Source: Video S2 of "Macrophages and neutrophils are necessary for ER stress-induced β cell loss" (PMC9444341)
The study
The authors use zebrafish larvae whose skeletal muscle is insulin resistant (zMIR fish, expressing dominant-negative Igf1r in muscle), feed them in excess for 8 h on each of three days, and ask how immune cells and pancreatic β cells interact.

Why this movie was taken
To inspect neutrophils and β cells more closely, with shorter intervals and a longer recording than their other movies. It should be a zMIR larva, about 66-68 h after the first overfeeding began at 6 days post-fertilization, immobilized in agarose with anaesthetic. Red: β cell nuclei of the principal islet (ins:H2B-mCherry), labelled "β cell (cluster)". Green: neutrophils (LyzC:GFP). Single panel, confocal; stacks averaged about 35 µm deep, with 1.2 µm steps. The text gives 15 s intervals over 2 h; the last usable frame reads 1:34:46. The printed clock is h:min:s. Scale bar 50 µm.

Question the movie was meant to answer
How do neutrophils move in and around the islet over time, and what happens to the β cells meanwhile?

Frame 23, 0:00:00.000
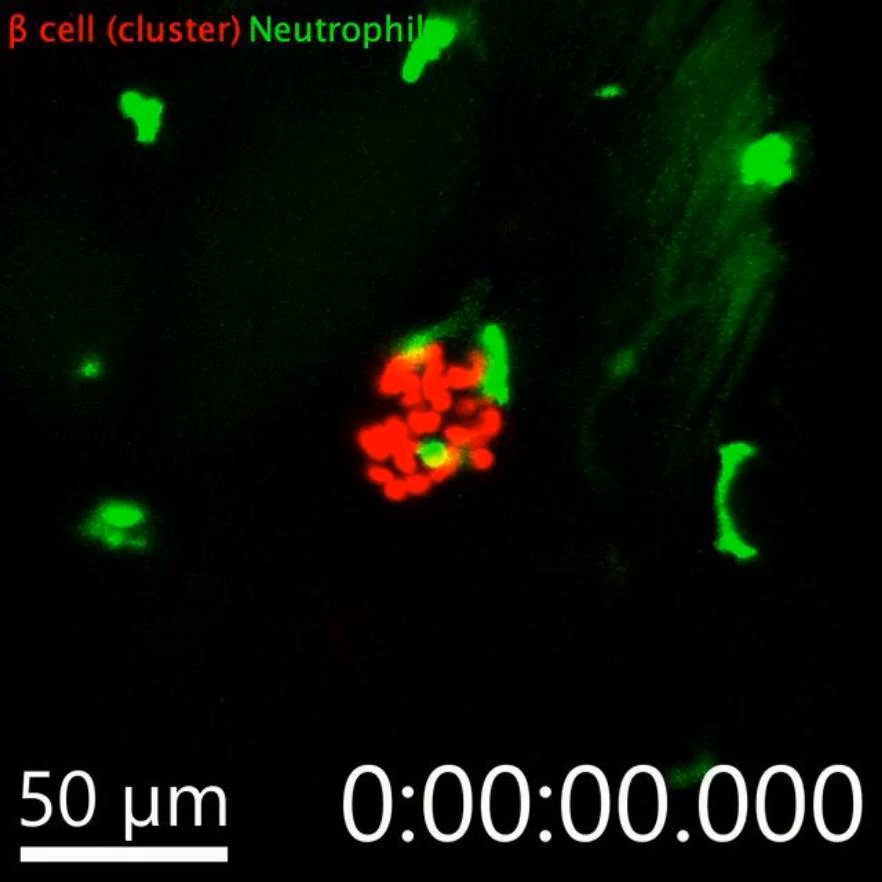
The principal islet of this larva is a compact ball of β cells, roughly 35-40 µm across, that secretes insulin in response to nutrients. Because its muscle responds poorly to insulin, overfeeding should raise the demand on these cells; in zebrafish, overnutrition is known to drive compensatory β cell expansion. H2B-mCherry marks only their nuclei, so the gaps between nuclei hold unlabelled cytoplasm and probably other endocrine cells and vessels. Neutrophils, filled with LyzC-driven GFP, are fast amoeboid cells that patrol tissue and follow chemoattractants from stressed, damaged or infected sites. The movie tests whether they merely pass the islet or repeatedly return, stay and affect its cells.

Neutrophils are already at the islet, late in the feeding regime. One lies elongated for about 20 µm along its margin, as if crawling along the surface or in an adjoining vessel. A rounded GFP body about 7 µm wide overlaps nuclei within the cluster, and a fainter signal touches the opposite shoulder. If the stack is projected, overlap alone cannot separate entry from lying above or below. Other neutrophils, compact or stretched into an arc, are scattered through surrounding tissue, so contact is not yet evidence of recruitment. The β cell nuclei form a coherent cluster without obvious widespread fragmentation.

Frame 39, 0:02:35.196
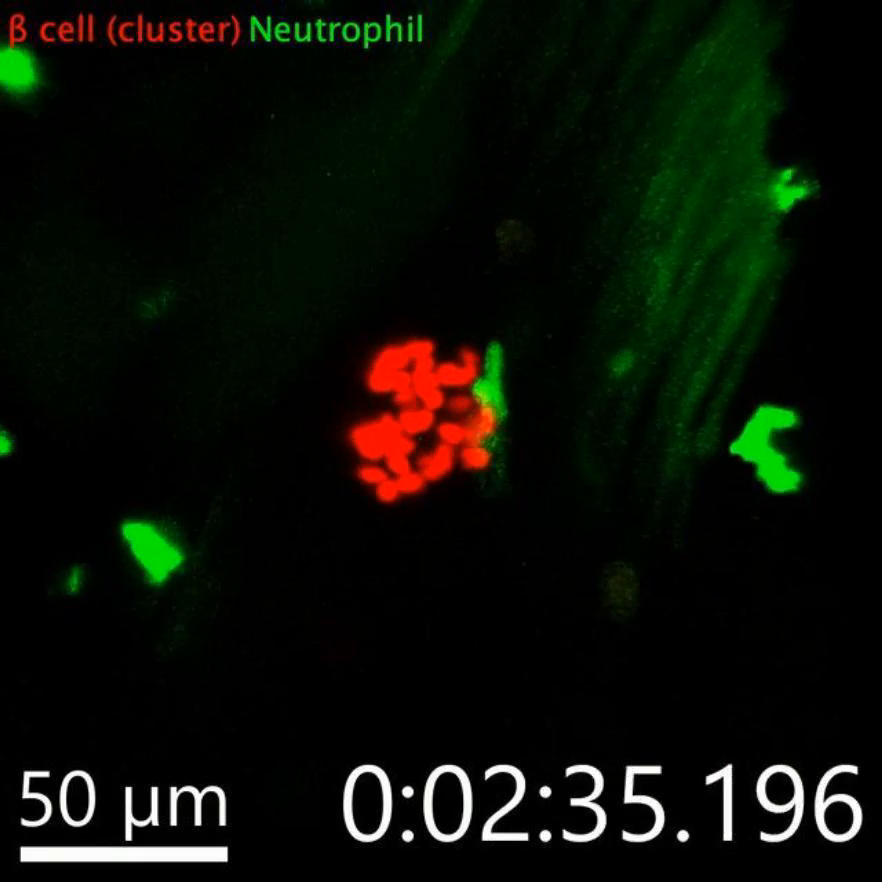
Neutrophils are passing through the islet's surroundings in brief visits, rather than one cell holding its place. The rounded cell over the nuclei elongates within 22 s, and by 44 s neutrophil GFP forms a band across the cluster beside the marginal cell. By 1:06 both sites are empty and two neutrophils lie on the opposite flank; those are gone by 1:28. At 1:50 a band again crosses the nuclei while a rod lies off the upper shoulder; the band is gone by 2:13, leaving rods at the shoulder and original margin, and only the margin stays filled now. Identities cannot be linked across these changes.

Such tens-of-micrometre changes within 22 s exceed typical neutrophil crawling, about 10 µm/min. Together with the narrow rod shapes and reused margin, they favour cells squeezing through islet capillaries, though vessels are unlabelled. By contrast, the arc-shaped neutrophil far from the islet gradually contracts into a lobed cell, consistent with amoeboid migration in tissue.

The β cell nuclei keep their arrangement, so these contacts cause no visible nuclear damage.

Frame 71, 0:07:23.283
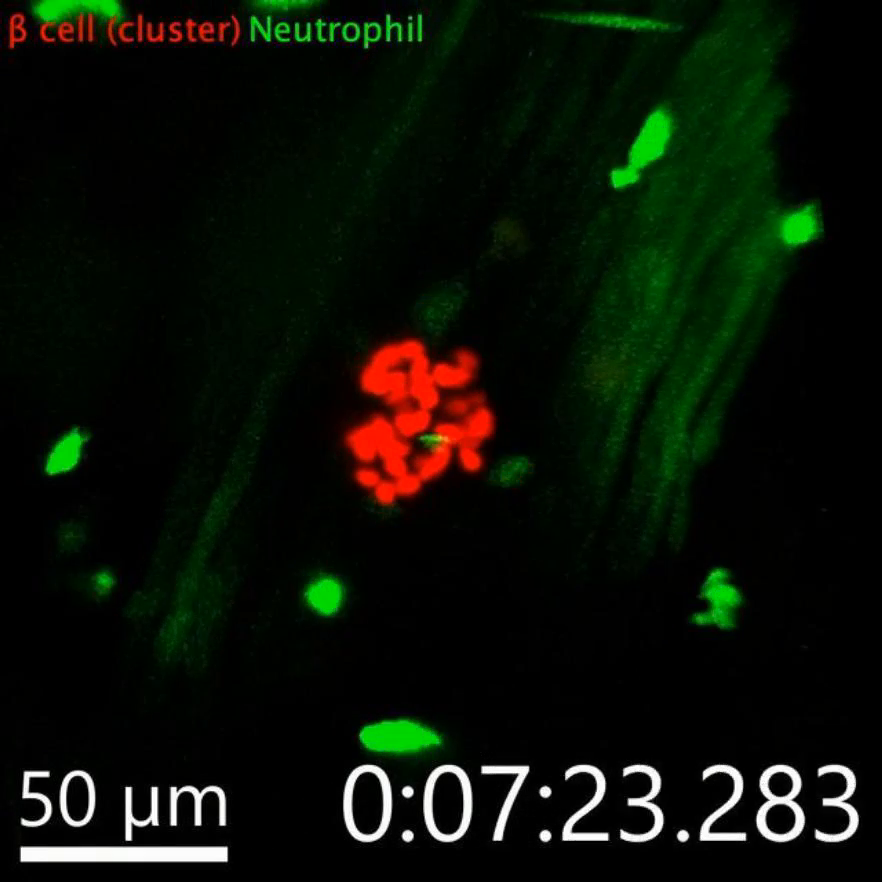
Neutrophils keep cycling through the same sites at the islet, while two neutrophils crawl past it in the tissue. GFP moves from the margin into the nuclear cluster by 3:20, fills shoulder, flank and gap at 3:41, retreats to two rods at the upper shoulder at 4:04 and is almost gone by 4:26. At 4:48 a curved band over 40 µm long runs down the margin and across the nuclei; that length suggests several cells in file, supporting travel through an islet vessel. The cluster is clear again at 5:10, the flank refills at 6:16-6:38 and empties within 22 s, and now a sliver lies in a gap between nuclei, though its depth is uncertain.

A large neutrophil beside the islet crawls about 75 µm in under 5 min, stretching and rounding as it goes. At roughly 15 µm/min it outpaces the earlier 10 µm/min benchmark, so speed alone is weaker evidence for vascular transport. It stays about 75 µm from the islet's centre, so it shows no attraction. A smaller neutrophil appears below the islet at 5:10, crosses beneath it some 35-40 µm from its centre and has now nearly stopped on the other side.

The faint striped GFP is probably muscle, perhaps carrying the EGFP-tagged dominant-negative receptor. β cell nuclei remain intact.

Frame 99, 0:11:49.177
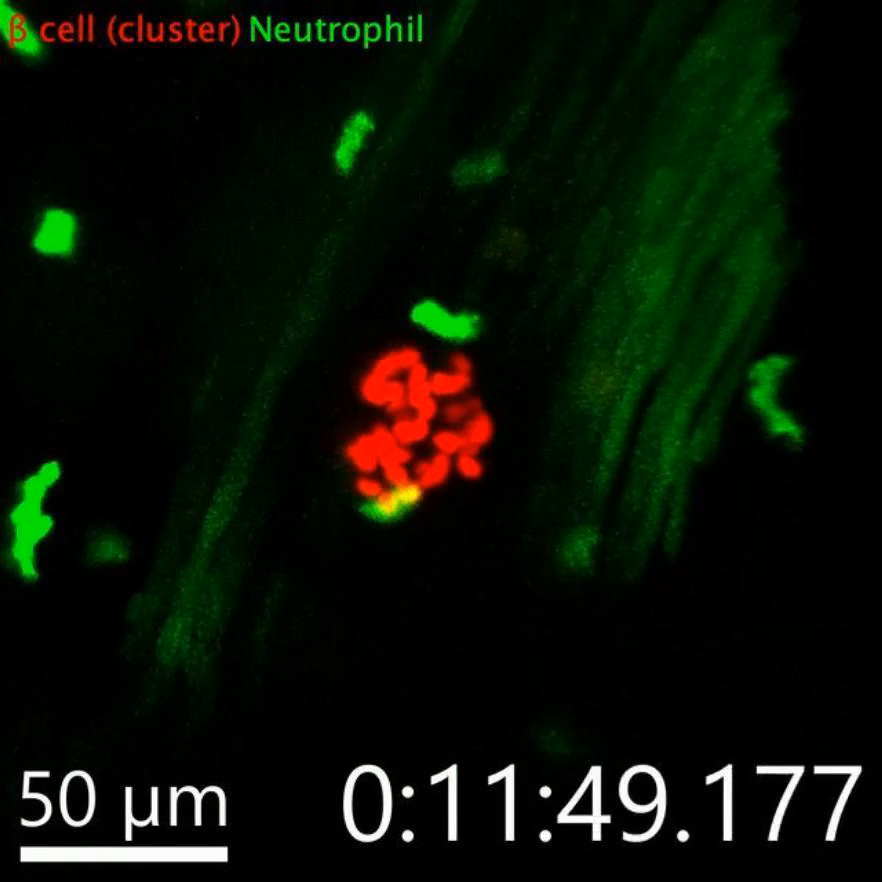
A neutrophil that had paused just outside the islet now crawls around its edge, the first approach that can be followed step by step. The rounded cell, about 45 µm from the islet's centre, barely moves until 8:29, then sets off and passes along the flank opposite the reused margin at 9:58-10:20. It touches the upper flank by 10:42-11:04, roughly 20 µm from the centre, and now lies just off the upper shoulder. Its size and rounded outline persist, with steps of up to 16 µm per 22 s, so one cell moving at about 28 µm/min is the simplest reading; a second, curved neutrophil lies close by only at 9:36. Such a path could be attraction or surface probing. The lobed neutrophil by the muscle, however, crawls about 10 µm/min without heading there, and the large neutrophil below the islet leaves the field.

Other visits stay brief: GFP lies on the lower margin from 8:29 to 9:14, is absent at 9:36, and has been back since 11:04, supporting a reused path. The β cell nuclei remain intact.

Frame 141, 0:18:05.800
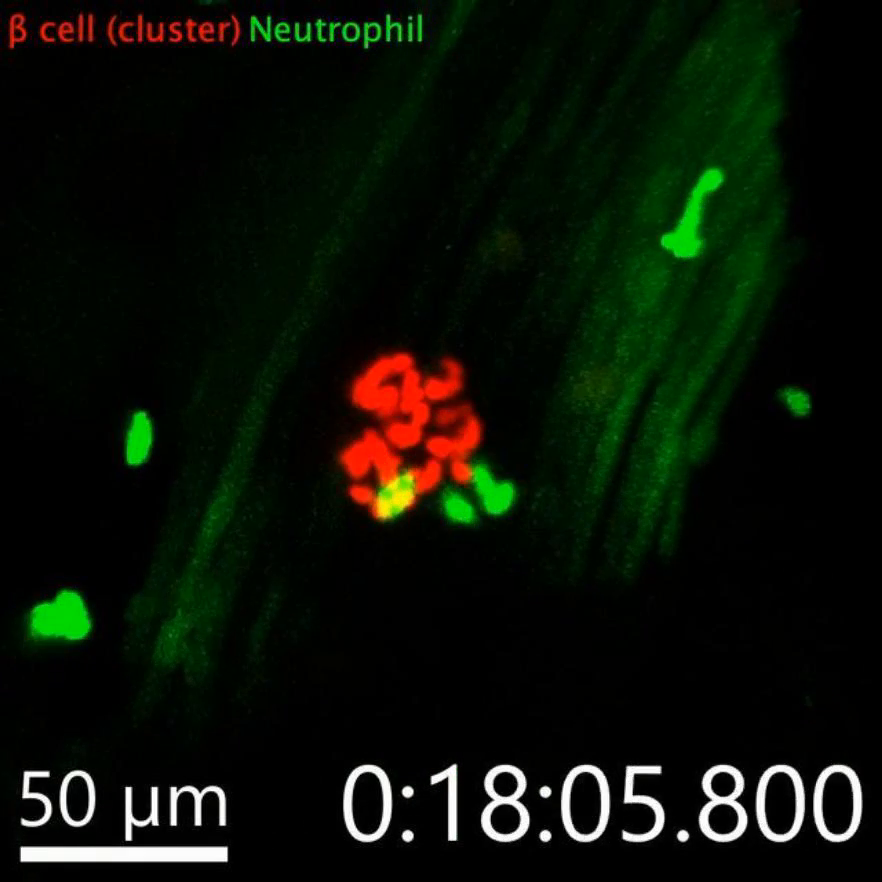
Neutrophil contact with the islet comes in bursts, with a lull in between, so these cells are not steadily accumulating. At 12:33 GFP lies over the nuclei and flank, again along a reused route. The flank is briefly touched at 13:39, and a rounded body overlies the cluster at 14:24 beside another flank contact. From 14:46 to 16:59 only faint traces remain, mostly at the shoulder. A new burst begins at 17:21 with a rod off the shoulder and a band along the flank, then spreads over the nuclei by 17:43. Three GFP bodies now sit at the lower edge, one overlapping nuclei, though entry is unproven. Such clustering could reflect traffic through one vessel or a local attractant.

The neutrophil from the upper shoulder crawls steadily away at about 30 µm/min, reaching the muscle by 13:39 and nearing its outer edge by 14:24. Its approach was a pass around the islet rather than capture. Another neutrophil crawls over the muscle at about 11 µm/min after 15:08, alternately rounding up and stretching out a long tail, as expected of amoeboid migration, yet hardly nears the islet. The β cell nuclei keep their arrangement, with no visible fragmentation.

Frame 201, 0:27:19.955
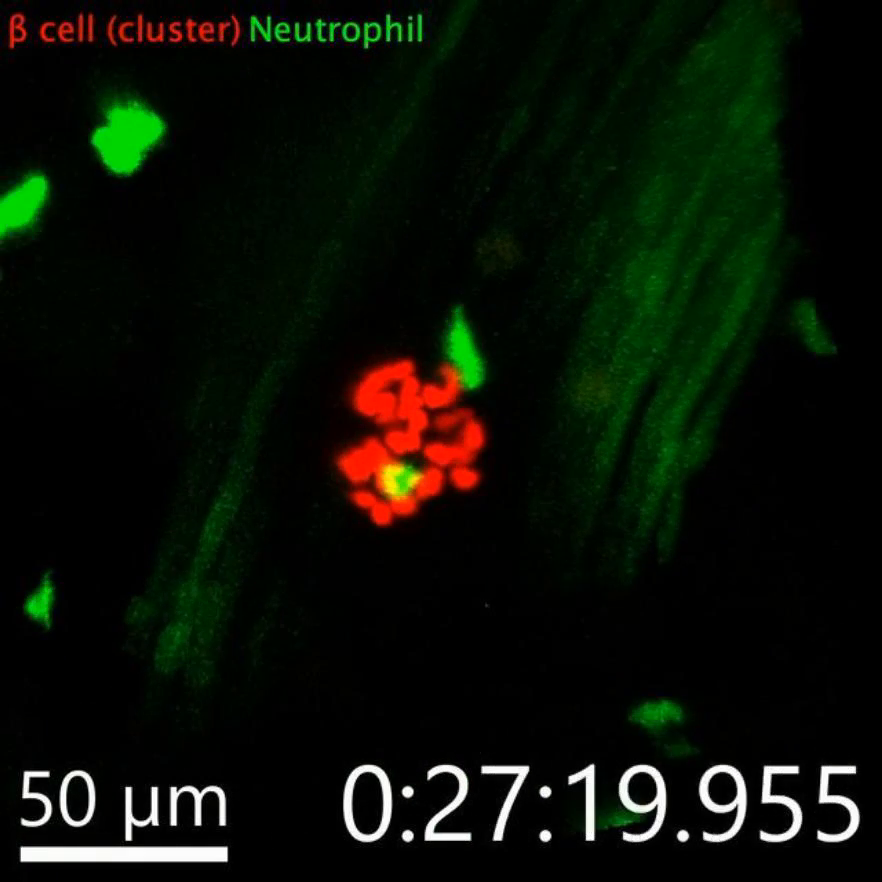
Neutrophils now stay in contact with one side of the islet for longer, so brief passage no longer describes every contact. GFP lies on the lower margin at 19:34, reaches the flank by 21:03, stays over the upper nuclei to 25:51, and extends off the shoulder now. If this is mainly one cell, it moved at about 10 µm/min, then dawdled for nearly 5 min: typical of crawling or adhesion, either on the islet or inside a vessel. Replacement by other cells remains possible. A thin GFP streak beside the opposite flank at 22:54 still suggests fast capillary transit, and the neutrophil now in a gap between nuclei has uncertain depth.

There is no general pull toward the islet. The muscle neutrophil crawls past, some 70 µm away, at 15-20 µm/min until about 22:54, when it lies end to end with another. A large neutrophil at the opposite side travels past at about 15 µm/min without turning. β cell nuclei remain intact, so prolonged contact causes no visible damage.

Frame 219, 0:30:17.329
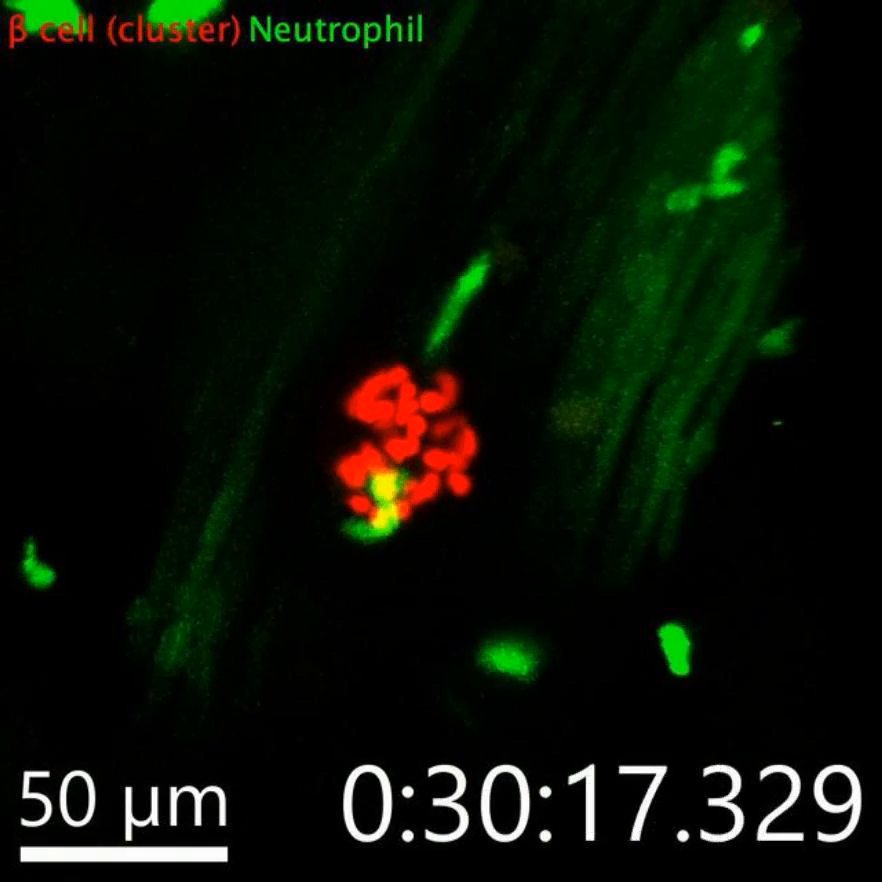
Neutrophils return to rapid traffic, reusing the same routes through or over the islet. The shoulder cell that lingered is gone by 28:04, so its long contact ended without stable retention. A neutrophil seemingly moves from the nuclear gap to the lower margin, then onto the adjoining flank by 28:26, at 20-25 µm/min if it is one cell. By now GFP again traces gap and lower margin, consistent with a successor following the same curve. At the shoulder, two neutrophils at 29:55 give way to a rod nearly 30 µm long and only about 5 µm wide, extending off the islet. Repeated paths and stretched shapes strengthen the case for confinement in islet vessels, though vessels remain unlabelled.

Tissue neutrophils disagree on direction: two below the islet move roughly 15-20 µm closer after 29:10, while the large pair opposite crawls out of the field. Local attraction is possible, but unproven. β cell nuclei remain intact.

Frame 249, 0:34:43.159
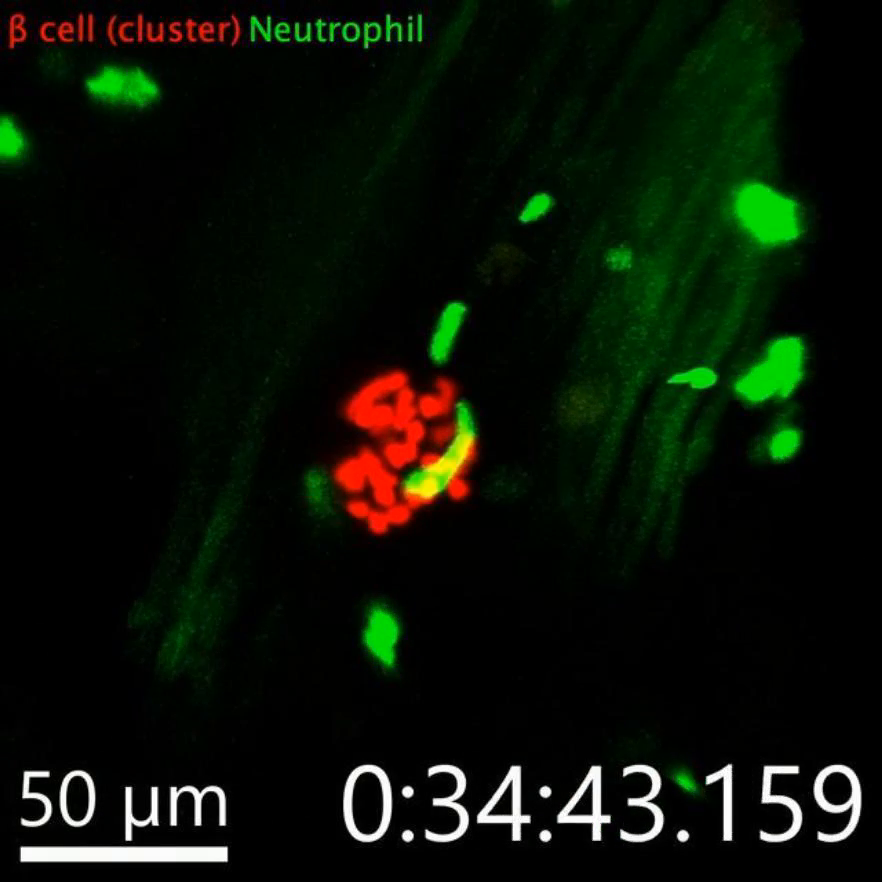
Neutrophils linger on one flank of the islet for about 2 min, then clear it, so this looks more like closely spaced visitors than a settled cell. GFP holds the lower margin until 31:23, reaches the nuclear gap and flank by 31:45, and occupies the flank at every time to 33:36 while the gap empties and refills beside it. By 33:58 GFP has slid to the lower outer edge; at 34:21 the flank and gap are empty and only the lower margin is occupied. A band now fills the flank and gap again. One crawling cell cannot easily explain this clearing and return within 22-44 s; successive cells in a shared channel fit better. At the shoulder, the 30 µm rod is gone by 30:39; another rod now lies there, with a second neutrophil farther along the same line, strengthening the case for a vessel.

The hint of attraction below the islet weakens: one of the two neutrophils turns away and leaves, while the other crosses beneath at about 19 µm/min, coming within 45 µm of the centre without turning in. Several large neutrophils instead appear at the outer edge of the muscle. β cell nuclei remain intact.

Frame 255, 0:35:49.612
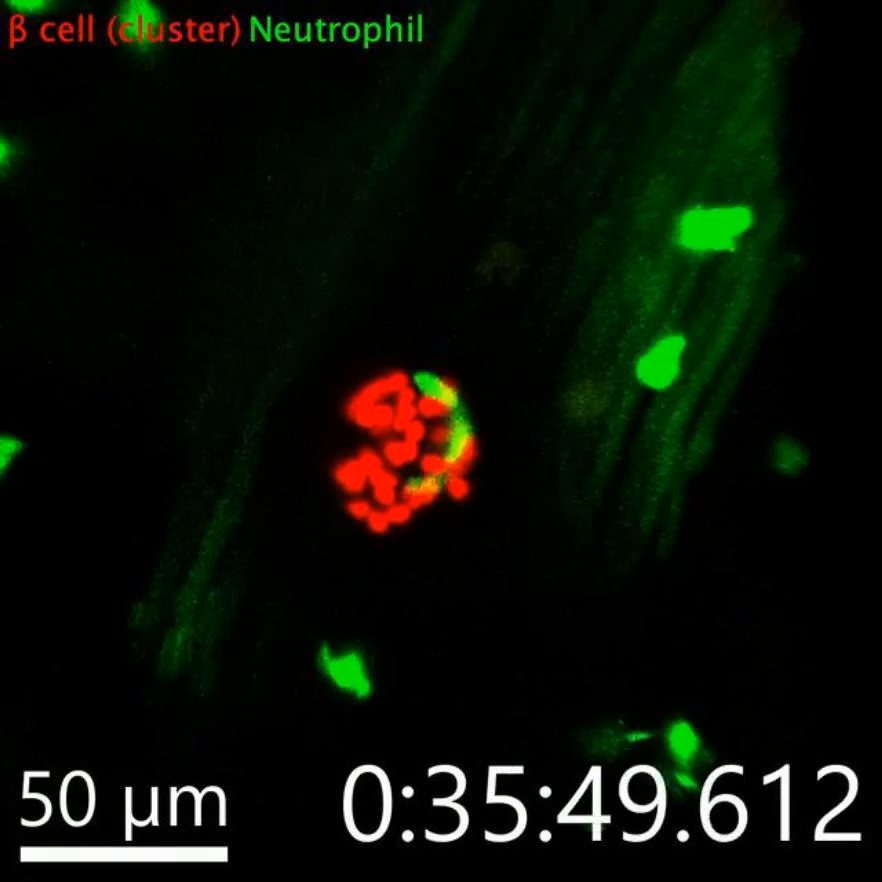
Neutrophils clear the islet and return within seconds, which favours successive cells moving along shared routes. The flank band shortens by 35:05 while GFP appears at the nuclear gap and as an arc on the opposite lower margin; at 35:27 no GFP touches the islet. By now, a curved band of roughly 30 µm again runs from the shoulder along the flank to the gap. A hair-thin GFP streak over 20 µm long near the muscle at 35:27 is probably a neutrophil swept past during the scan, supporting blood flow as the carrier.

Large tissue neutrophils behave differently, remaining trackable. Two move inward over the muscle, at about 23 and 12 µm/min; the faster is now some 65 µm from the islet's centre. The cell below moves away at about 11 µm/min, so a shared islet attractant remains unproven. β cell nuclei remain intact.

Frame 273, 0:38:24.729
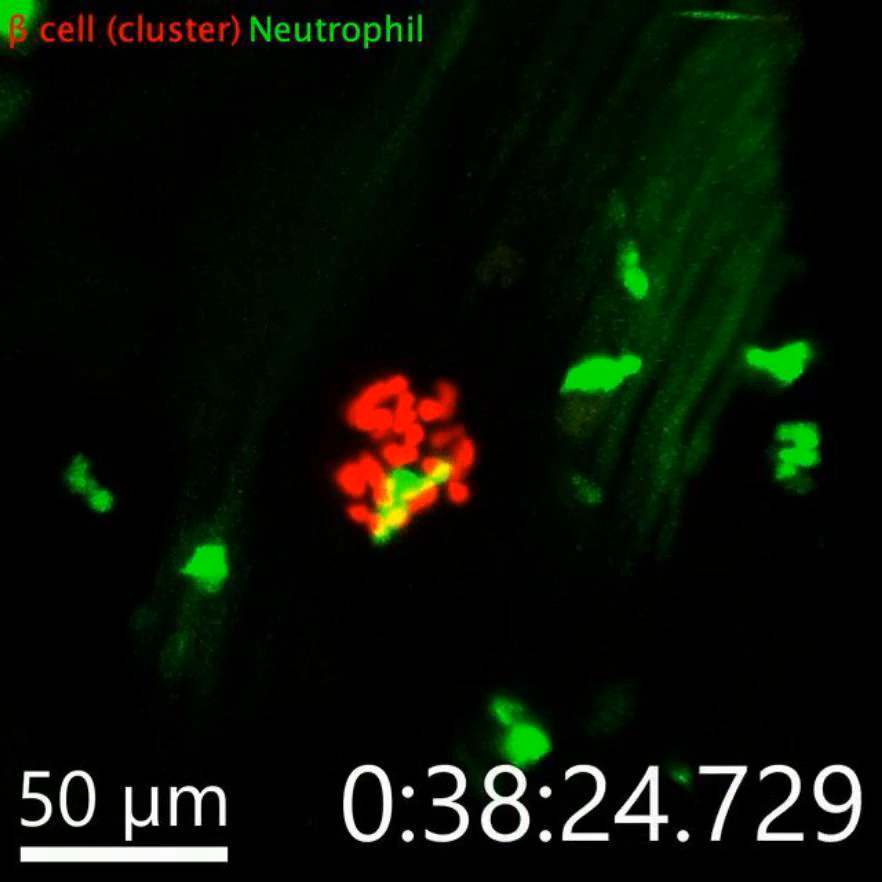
Neutrophils again clear the islet and refill it along the same curve, as expected if cells pass successively through a shared vessel. Only remnants persist at the shoulder and nuclear gap at 36:33, and no GFP touches the islet at 37:18. A roughly 23 µm band lies along the flank at 37:40, and now GFP fills the gap down to the lower margin, about 20 µm/min if it is one cell. A hair-thin streak at the far end of the muscle appears at 36:33 and again now in the same place, and a neutrophil beyond the muscle has a comb-like outline. Both suggest cells displaced during the scan, probably by pulsatile blood flow.

Tissue neutrophils still disagree. Of the two at the muscle, whose identities could have swapped, one is now about 50 µm from the islet's centre while the other lies farther out. The cell below passes within about 40 µm at 25-30 µm/min without turning in, then slows beside the opposite muscle strip. Chance passage explains this as well as attraction. β cell nuclei remain intact.

